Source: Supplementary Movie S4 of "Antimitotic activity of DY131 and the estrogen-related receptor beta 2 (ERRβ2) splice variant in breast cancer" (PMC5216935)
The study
The authors treat human breast cancer cell lines with DY131, a synthetic agonist of the orphan nuclear receptors ERRβ and ERRγ, and examine growth, survival and the cell cycle.

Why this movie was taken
It belongs to a live-imaging set comparing DMSO, two DY131 doses and two reference drugs. MCF7 cells stably expressing histone H2B-GFP (green, marks chromatin) were held in 100 nM nocodazole for 18-22 h, washed, and released into drug medium, probably 5 µM DY131. Spinning disk confocal, 20x objective, 10 planes 1 µm apart at each time point. Single field; white arrows appear to mark cells being followed. The clock, repeated enlarged at right, runs from 0 to about 6 h 15 min over 56 frames. The scale bar label is not clearly legible.

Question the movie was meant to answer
What happens to the chromatin of cells after release from nocodazole into this medium, and when?

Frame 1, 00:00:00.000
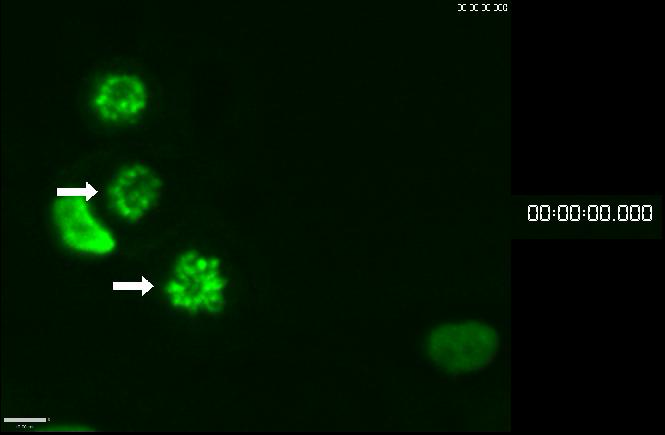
These MCF7 cells carry H2B-GFP in their nucleosomes, so the signal reports how their DNA is packed and where it lies. Normally a cell entering mitosis condenses its chromosomes, and spindle microtubules capture the kinetochores and line them up at the metaphase plate. Kinetochores that lack proper attachment keep the spindle checkpoint on, restraining APC/C-Cdc20, so cyclin B and securin persist and anaphase waits. Nocodazole blocks tubulin polymerisation and so holds cells in this waiting state. Washing it out should let a spindle rebuild, and the experiment asks whether cells released into drug, probably DY131, can then align and separate their chromosomes.

At time zero three cells, including both arrowed ones, are in a prometaphase-like arrest: their chromatin is resolved into condensed clumps and short rods, with no plate. In the upper two the chromosomes form a rough ring or shell around a dimmer centre; in the lower arrowed cell they spread as a ragged rosette. This fits chromosomes without a working bipolar spindle, although microtubules are unlabelled. The smooth chromatin of the curved nucleus beside the upper arrowed cell and of the distant oval nucleus indicates interphase; these cells either had not entered mitosis or had already slipped out of it.

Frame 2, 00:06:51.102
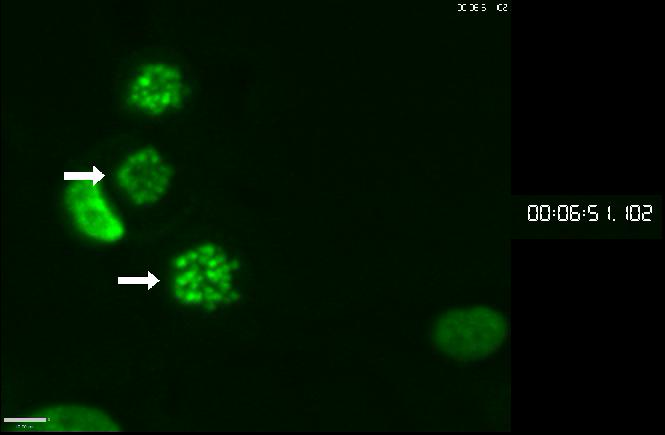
All three mitotic cells remain in the prometaphase-like state: seven minutes into the recording, their chromosomes are still condensed and no plate or separation has appeared. In the lower arrowed cell the rosette has loosened into more evenly scattered clumps, and in the uppermost cell chromatin now occupies more of the formerly dim centre. The chromosomes have therefore shifted, but without a common axis. Early capture by regrowing microtubules could do this, but so could passive tumbling of the rounded cell or a change in focus. The uppermost cell also moved relative to its neighbours, beyond the drift of the whole field, probably because rounded mitotic cells adhere weakly.

In other cells microtubules regrow within minutes of nocodazole washout, but a bipolar spindle and alignment usually take tens of minutes. The missing plate thus says nothing yet about the drug. The interphase nuclei keep smooth, decondensed chromatin.

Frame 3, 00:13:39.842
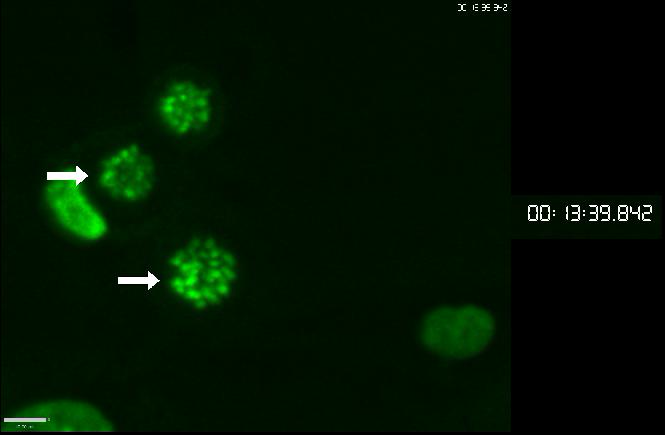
The three mitotic cells are still held before anaphase: nearly 14 minutes into the recording, their chromosomes remain short, condensed and spread, with no plate or separated sets. Persistent condensation implies that Cdk1-cyclin B activity remains high, probably because enough kinetochores are still unattached or poorly attached to keep the checkpoint on.

In the upper arrowed cell, chromosomes along one side have become more distinct while the centre stays dim, so they still surround a chromatin-poor core. A rebuilding spindle could occupy that core, but a shell left from the arrest would look the same, and a focus change could sharpen one side. The lower arrowed cell keeps its scattered chromosomes without a common axis.

The uppermost cell again travels against the drift of its neighbours, supporting weak adhesion; a faint halo, probably unincorporated H2B-GFP in its cytoplasm, outlines its rounded body. The interphase nuclei stay decondensed. This delay is still too short to attribute to the drug.

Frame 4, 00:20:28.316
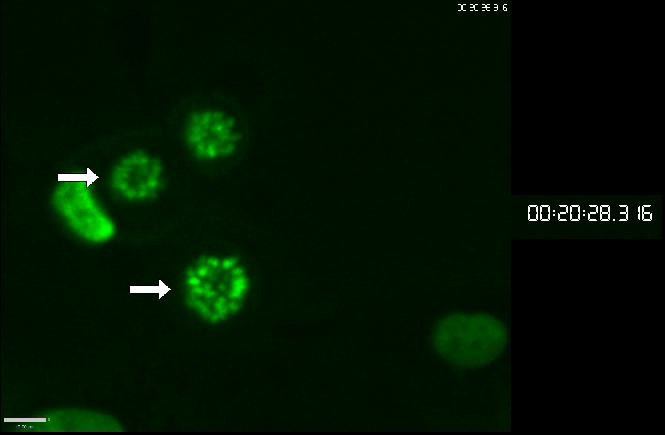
In the lower arrowed cell the condensed chromosomes have shifted outward, the first rearrangement here that looks organised: many clumps now line the rim around a partly cleared core, though some remain inside. The upper arrowed cell shows a more even, closed ring around its dim centre, which suggests that the one-sided pattern seen earlier was mostly tilt or focus.

In other cells, chromosomes early in prometaphase often form a ring around the growing spindle, as microtubules and chromokinesins push their arms outward. A regrowing spindle, bipolar or monopolar, could therefore fill these cores. A bipolar plate seen end-on could also look ring-like. However, an optical section through a chromosome shell would look similar, and microtubules are unlabelled.

The uppermost cell remains a compact, condensed cluster and has moved farther than its neighbours. By about 20 minutes no cell has separated its chromosomes or decondensed them, so all three remain before anaphase, probably with the checkpoint still active.

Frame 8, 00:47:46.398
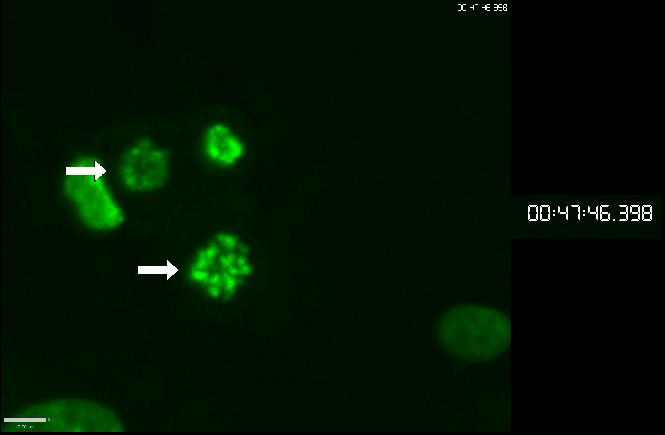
The uppermost cell is drawing its chromosomes together, the first sustained reorganisation here: from about 27 minutes its loose cluster contracts, losing some two fifths of its projected area by 48 minutes, and ends as a small, bright ring with a dim centre. A rebuilt spindle could do this, with captured chromosomes congressing into a rosette or a metaphase plate seen face-on; chromosomes around a monopolar spindle could look similar. Chromatin collapse at the start of death is less likely, because its faint cytoplasmic outline stayed broad and rounded during the contraction.

The lower arrowed cell stays in prometaphase with coarse, condensed clumps. Its chromosomes refilled the core, so the ring at 20 minutes was transient and weakens my suggestion of an organised spindle there. The upper arrowed cell has also lost its even ring, and its chromosomes look dimmer and less distinct, which may be defocus or early decondensation. No cell has separated its chromosomes by 48 minutes. The neighbouring cells' different behaviour suggests that spindle recovery is not synchronous.

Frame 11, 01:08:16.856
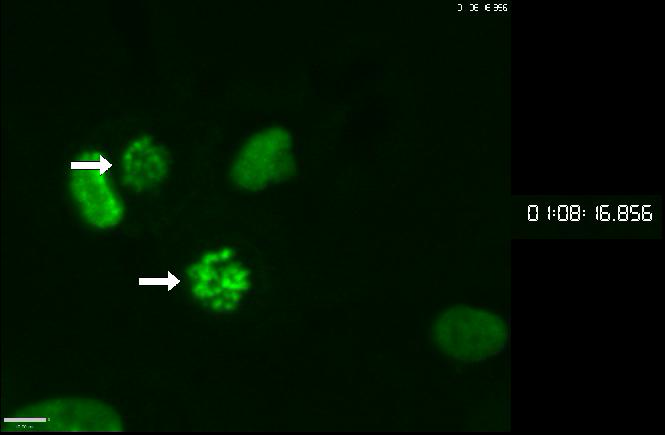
The uppermost cell leaves mitosis without visible chromosome separation. By about 55 minutes its compact ring has become smooth chromatin and the faint outline of its rounded body has gone, and by 68 minutes it has one large, indented nucleus. Such decondensation implies that Cdk1 activity has fallen, letting phosphatases reverse mitotic phosphorylation and a nuclear envelope re-form and import proteins to swell the nucleus. No plate or second chromatin mass appears, and the nucleus carries roughly 80 to 90% of the summed H2B-GFP of the starting cluster, where a daughter should carry about half. This is therefore probably mitotic slippage: cyclin B drains away despite an unsatisfied checkpoint, leaving a nucleus with the full replicated, probably tetraploid, genome. A vertical division with a sister out of focus, or a brief anaphase between frames, is unlikely, though signal summed from a limited depth is only a rough measure.

The earlier contraction was therefore probably the chromosome clustering known at mitotic exit, rather than congression.

Both arrowed cells stay condensed and unaligned. The upper one again shows discrete puncta, weakening my suggestion of early decondensation. Neighbours thus differ in how long they hold the arrest; one slippage cannot be attributed to the drug.

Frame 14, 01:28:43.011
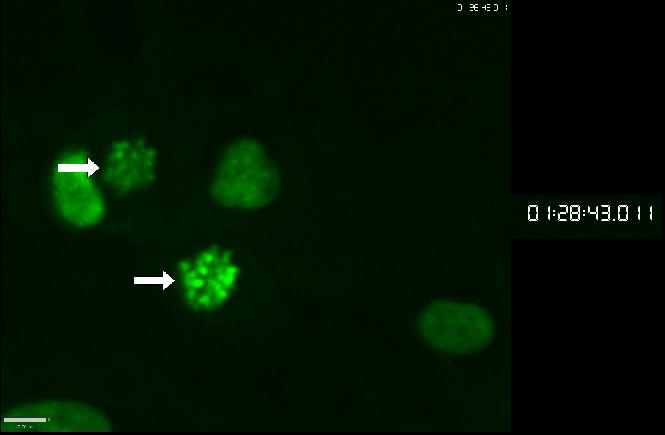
Both arrowed cells are still held in a prometaphase-like state at almost 89 minutes, so their Cdk1-cyclin B activity presumably remains high. Their condensed chromosomes shuffle from frame to frame but never gather on an axis. The upper cell's clear centre partly refills while short rods still project from its rim, and the lower cell's clumps redistribute without forming a plate. In the movie that file order assigns to DMSO, the arrowed mitotic cell has its sister sets apart by 48 minutes, so the delay here is now suggestive. That cell already had a rough plate in its first frame, however, so it is not a matched start. Poor spindle recovery, perhaps drug-induced or from incomplete washout or the long arrest, could keep the checkpoint on; without microtubules I cannot separate these.

The cell that left mitosis continues into an interphase-like state. Its nucleus fills out its deep indentation, becoming broader and slightly dimmer, as expected if nuclear import swells it and spreads the same histone through more volume. It remains single, with no sister nucleus appearing, which strengthens the slippage reading.

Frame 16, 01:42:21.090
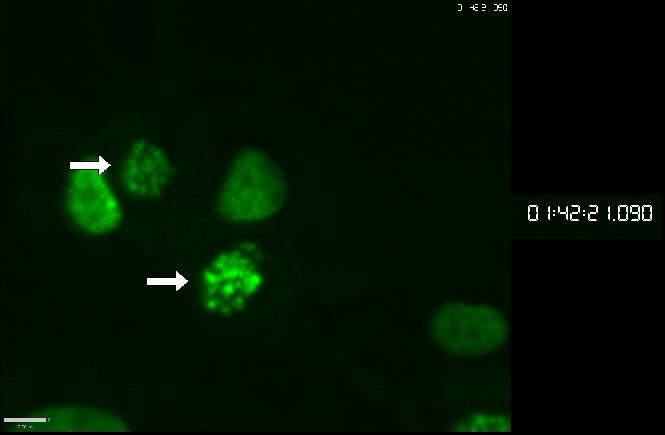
The lower arrowed cell is probably still in prometaphase, but its chromosomes are becoming unevenly distributed. Rods that projected from one side at 89 minutes now form a small, dimmer group partly set apart from the main mass. This is too unequal and irregular for ordinary anaphase. Uncaptured chromosomes, or chromosomes pulled toward a stray pole, could account for it; so could part of the cluster tilting out of focus.

In the upper arrowed cell, the coarse ring seen at about 95 minutes gives way to a rounder, dimmer cluster of finer puncta. This may be early decondensation before slippage, but puncta remain, and a similar dimming at 48 minutes reversed, so exit is not established.

A third cell with clumped, probably mitotic chromatin enters from the field's edge, against the general drift, again consistent with weak adhesion of rounded cells. The cell that already exited keeps one smooth nucleus, so no recognisable chromosome segregation has yet been seen.

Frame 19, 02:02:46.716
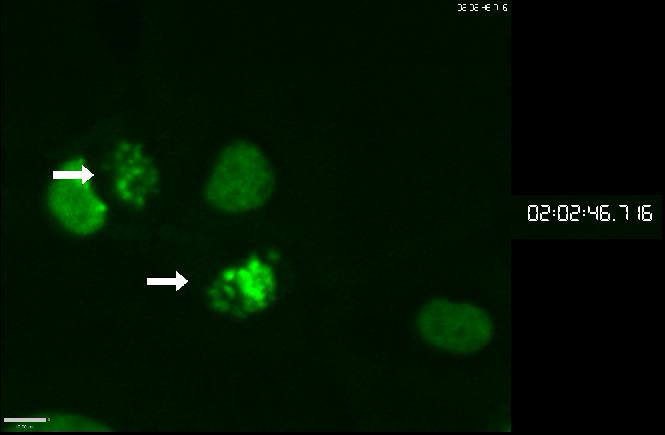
The lower arrowed cell begins to concentrate its chromosomes. From about 116 to 123 minutes they gather into a dense mass toward one side, leaving looser clumps on the other and one small piece beyond the mass. A partly recovered spindle could do this, with captured chromosomes congressing while others stay unattached or sit near a pole; that would still sustain the checkpoint. Clustering before slippage, as in the uppermost cell, or a tilted cluster seen in projection could look similar. The mass is irregular, so I would not yet call it a metaphase plate. The small group set apart at 102 minutes did not persist as a unit, so it was probably tilt or transient chromosome movement.

The upper arrowed cell remains in prometaphase: its chromosomes are again distinct rods and puncta, now in a narrower, looser array, so the dimming at 102 minutes was not mitotic exit. The slipped cell keeps its single smooth nucleus. Two hours after recording began, no cell has visibly segregated its chromosomes, though the drug's role remains unresolved.

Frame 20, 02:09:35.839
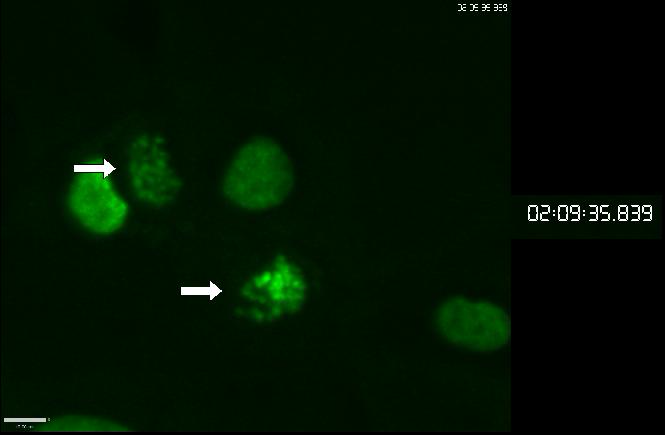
The lower arrowed cell appears to lose its chromosome gathering: within seven minutes the dense mass looks looser, with separate clumps, while rods and puncta still fan out on the opposite side. However, its summed H2B-GFP falls by about a quarter in the same step, and the upper arrowed cell's falls too, while the flatter interphase nuclei hold theirs. Both tall, rounded mitotic cells have therefore probably moved partly out of the imaged depth, and some of the loosening may be only this. It weakens neither a forming plate nor clustering before slippage by much, although clustering before slippage should have led to smoothing, and none is seen. The cell probably remains in prometaphase with unstable or one-sided attachments. The small outlying piece is no longer distinct; it may have rejoined the mass or left focus.

The upper arrowed cell's chromosomes now appear as finer, dimmer puncta spread more evenly through the cluster. Because its neighbour dims at the same moment, depth is a better explanation than early decondensation, and similar dimming has reversed twice. Neither cell shows separated chromosome sets, and the slipped cell keeps its single, smooth nucleus.

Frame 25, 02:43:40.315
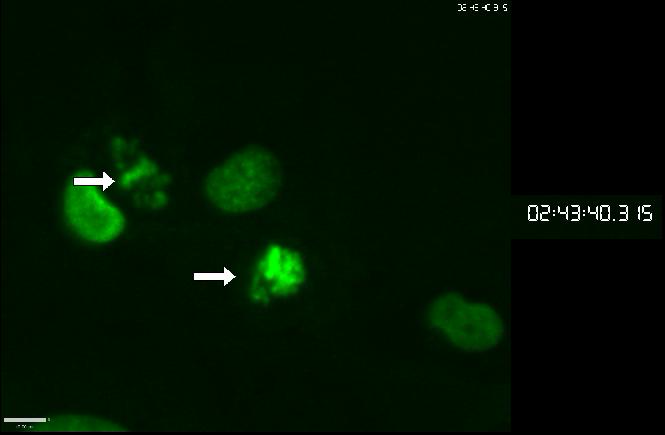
The upper arrowed cell now organises its chromosomes along an axis, the first good evidence here that a spindle with opposed poles has rebuilt. At about 136 minutes its puncta coarsen, and by 143 they form short parallel bars. From 150 minutes one bar persists across the cell's middle, with looser chromosome groups on both sides. This fits a partial metaphase plate: some chromosomes are bioriented, while others remain near the poles, where unattached kinetochores would keep the checkpoint on. A multipolar spindle, or sister chromatids coming apart during the long arrest (cohesion fatigue), could look similar. Anaphase is unlikely, since the central bar stays put while the flanking groups do not move steadily apart. The dimming at 129 minutes was therefore not mitotic exit.

The lower arrowed cell gathers its chromosomes into a dense mass from about 150 minutes, leaving a few outside. This lasts longer than the earlier gathering, but congression and clustering before slippage both remain possible. The slipped cell keeps its single nucleus.

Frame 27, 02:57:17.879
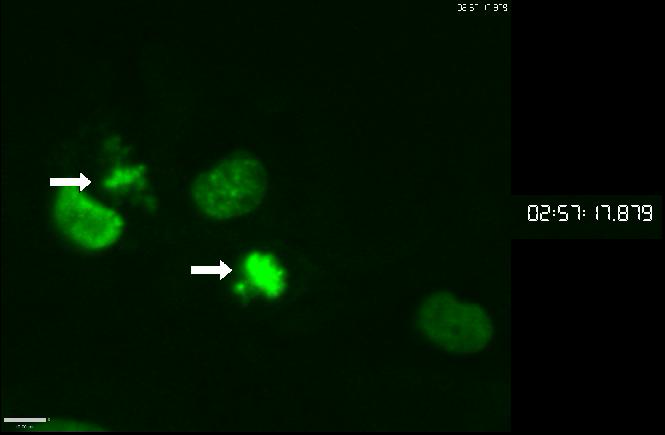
Both arrowed cells now appear to be congressing chromosomes on rebuilt, opposed-pole spindles, though neither has finished. In the lower cell, the loose mass tightens steadily over 14 minutes into a dense, thick bar, while the few chromosomes outside it shrink to a small group facing one broad side of the bar, where a spindle pole would lie. This favours a forming metaphase plate with uncongressed polar chromosomes over clustering before slippage, because the edges stay knobbly and the chromatin has not smoothed; even so, it could still collapse.

The upper cell keeps its bar, and this persistence supports a partial plate. The groups on either side become fainter and sparser, so some chromosomes may have joined the bar or simply left focus. In both cells the stragglers probably keep the checkpoint signalling, and no anaphase is visible.

The slipped cell's single nucleus shows brighter chromatin foci, perhaps heterochromatin reorganising in interphase or a change in focal plane.

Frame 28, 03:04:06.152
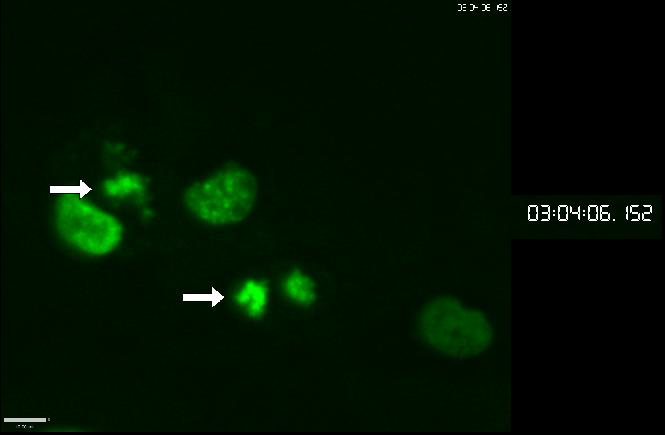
The lower arrowed cell has entered anaphase, the first clear chromosome segregation here: within seven minutes its thick bar has been replaced by two compact masses, roughly either side of where it lay, with no visible bridge. This confirms the metaphase-plate reading over clustering before slippage, and shows that the cell rebuilt a working bipolar spindle. Underneath, APC/C-Cdc20 presumably became active, destroying securin and cyclin B, so separase cut cohesin and microtubules pulled the sisters apart.

The small polar group is no longer distinct; it may have congressed just before anaphase, or been swept unsplit into the nearer mass. That mass is brighter, which could mean unequal segregation but could equally be focus. Both masses remain condensed and knobbly.

The upper arrowed cell keeps its bar with fainter groups on both sides, so it still appears to be in prometaphase. Segregation after three hours therefore indicates delay rather than a permanent block, though the drug's contribution remains unresolved. The slipped cell keeps one nucleus.

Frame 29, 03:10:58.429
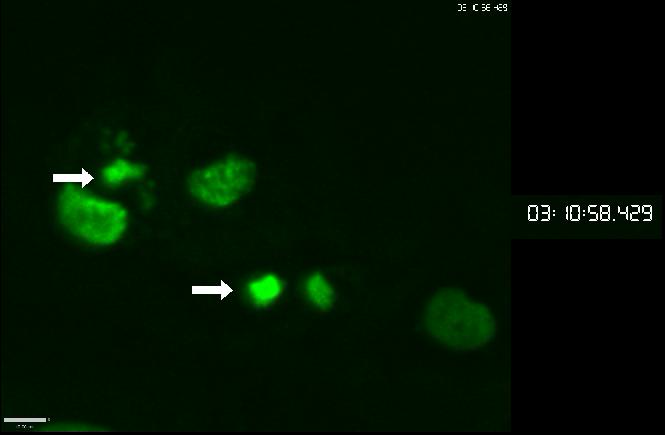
The lower arrowed cell carries its segregation through into late anaphase or early telophase. Its two chromatin masses move only a little farther apart, after making most of the separation before the previous frame. That fits fast poleward movement followed by slower spindle elongation or drifting apart of the daughters. Both masses also become denser and lose their knobbly edges, as expected when sister chromosomes cluster into one compact body before a nuclear envelope encloses them. No bridge or lagging chromosome is visible between them. The arrowed mass remains brighter and the other looks smaller, so unequal segregation is somewhat more plausible, though a different focal depth or tilt could still explain it. Cytokinesis cannot be judged from H2B alone.

The upper arrowed cell keeps its central bar, now slightly tighter, with faint chromosome groups still on both sides and not moving away. It therefore probably remains in prometaphase, with those stragglers keeping its checkpoint on.

The slipped cell's nucleus stays single but abruptly contracts, losing about a quarter of its projected area since 2 h 57 while its chromatin brightens. Rounding or tilting of the cell, or compaction under stress, could do this.

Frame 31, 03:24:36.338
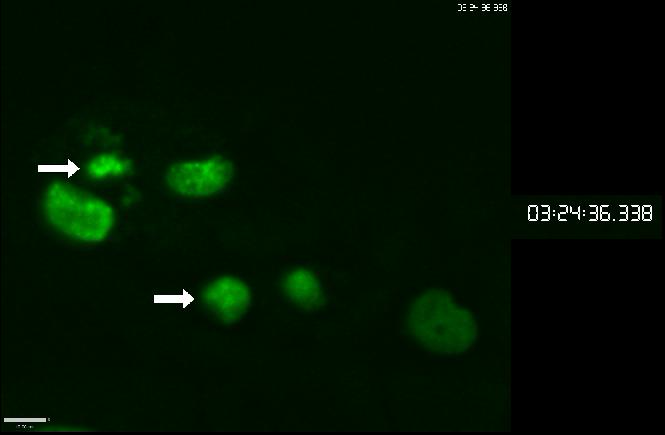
The lower arrowed cell has completed its exit from mitosis: both chromatin masses decondense into smooth, rounded, larger and dimmer nuclei within about 14 minutes. The arrowed one passes through a ring with a dim centre, as telophase chromatin often does, before filling out. Underneath, loss of Cdk1 activity presumably lets phosphatases undo mitotic phosphorylation, while new envelopes import protein and swell the nuclei, spreading the same H2B through more volume. The daughters also move farther apart, mostly after smoothing begins, which suggests cells respreading rather than spindle pulling; cytokinesis remains likely but unseen. The arrowed nucleus is still the larger, and because both have expanded, unequal segregation gains some support, although tilt or uneven swelling could contribute.

The upper arrowed cell keeps its knobbly central bar, with fainter chromosome groups still flanking it, so it probably remains in prometaphase. Neighbouring cells in the same medium thus have different fates.

The slipped cell's single nucleus goes on contracting and elongating: its projected area is now about a third below that at 2 h 57, while its total H2B-GFP has changed little. Its chromatin is thus probably packed into a narrower outline rather than lost, by cell rounding, tilt or stress.

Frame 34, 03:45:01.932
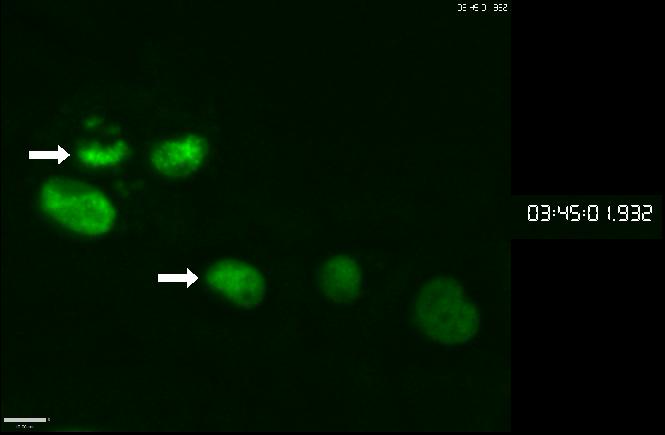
The upper arrowed cell comes closer to a true metaphase plate but still cannot enter anaphase. Its bar lengthens by about a fifth over 20 minutes and bows slightly, without clearly thinning, as expected if bioriented chromosomes are held under balanced pulling. Chromosome clumps persist on both sides, and those on the side facing away from the curved nucleus are now more distinct, without moving steadily outward. These are probably polar chromosomes that failed to congress, and their unattached or unstable kinetochores would keep the checkpoint on. Cohesion fatigue need not be invoked yet, since it tends to scatter a plate, but the continued hold could favour it later.

The lower cell's daughters continue into early G1: their nuclei swell and round, and a dim spot in the arrowed one may be a re-forming nucleolus. They keep moving apart, which supports respreading or migration. The arrowed nucleus remains larger and carries roughly twice its sister's summed H2B-GFP, so unequal segregation stays possible but unproven.

The slipped cell's nucleus is now over 40% smaller in outline than at 2 h 57, and its chromatin is brighter and coarser. It stays single and has not fragmented, so this could be compaction under stress or simply a rounder or tilted cell.

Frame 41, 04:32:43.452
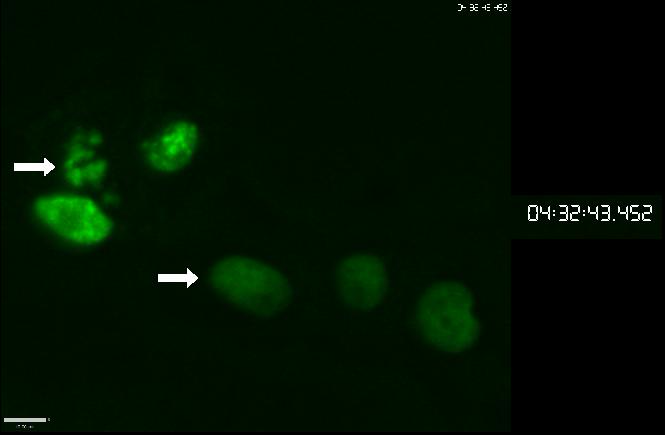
The upper arrowed cell loses its metaphase-like alignment without anaphase. Its plate holds until about 3 h 59 min, bends into a V by 4 h 05, and by 4 h 19 one arm reaches the chromosomes on the side away from the curved nucleus; by 4 h 33 the chromosomes are irregular clumps. They remain condensed, so Cdk1-cyclin B activity presumably persists. A V-shaped plate suits an additional or split spindle pole pulling chromosomes onto a second axis. Cohesion fatigue is also plausible: in HeLa cells held at metaphase, sisters come apart and chromosomes scatter from the plate before extra poles and spindle rotation appear (PMC3149067). The small group nearest the curved nucleus stays apart.

The lower cell's daughters continue into interphase as their nuclei enlarge, flatten and dim, consistent with cell respreading and chromatin decompaction.

The slipped cell's nucleus stops contracting; it deforms to a point, then rounds into a coarser, ragged-edged form. Mechanical deformation or chromatin stress could explain this, but death is not established.

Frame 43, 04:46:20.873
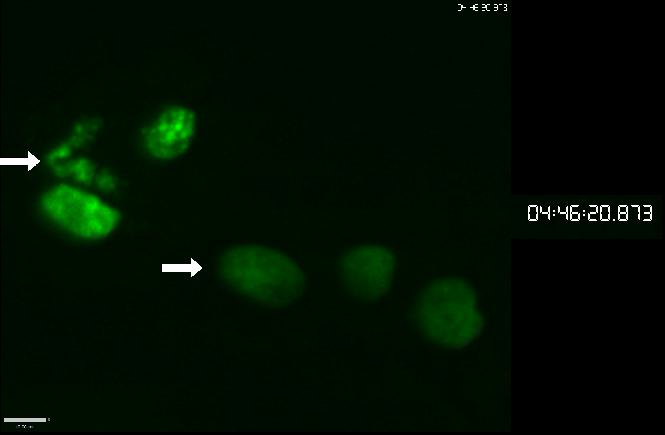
The upper arrowed cell regroups its condensed chromosomes along two diverging axes, which favours a spindle with at least three poles. Within 14 minutes the irregular clumps resolve into an open V: one arm extends away from the curved nucleus, the other runs beside it, and they still meet at the vertex. Opposed pulling between one pole inside the V and one outside each arm would produce this shape. Cohesion fatigue alone explains such renewed order less well, although some sisters could have separated. The opening V could also be the start of an uneven anaphase, but the joined arms and lack of compact, separate masses argue against calling it one.

The small group beside the curved nucleus now looks larger and lies almost in line with that arm, so it is no longer clearly set apart.

The slipped cell's nucleus keeps its coarse foci but neither shrinks nor fragments, so chromatin reorganisation or stress remains possible and death unproven. The lower cell's daughters stay in interphase.

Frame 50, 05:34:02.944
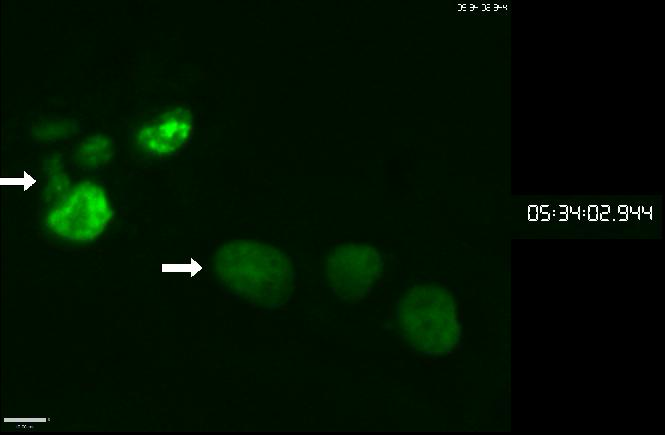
The upper arrowed cell finally segregates its chromosomes, but into three groups, and leaves mitosis. By 4 h 53 one arm of the V has detached; by 5 h the other has yielded a compact mass, leaving a V-shaped group at the vertex. This strongly supports a spindle with at least three poles, and the opening V I declined to call anaphase was probably its onset. Separase presumably cut cohesin once the checkpoint was satisfied or eroded.

By 5 h 14 the groups have smoothed and dimmed, as falling Cdk1 activity would allow, and they then spread apart. The arrowed group stays two-lobed for a while, suggesting incomplete separation. The unequal products are probably aneuploid, whether in separate daughters or one multinucleate cell.

The curved nucleus becomes indented and angular, perhaps squeezed by respreading neighbours. The slipped cell's nucleus narrows and its foci brighten, which strengthens chromatin stress or early death, but it has not fragmented. The lower daughters remain in interphase.

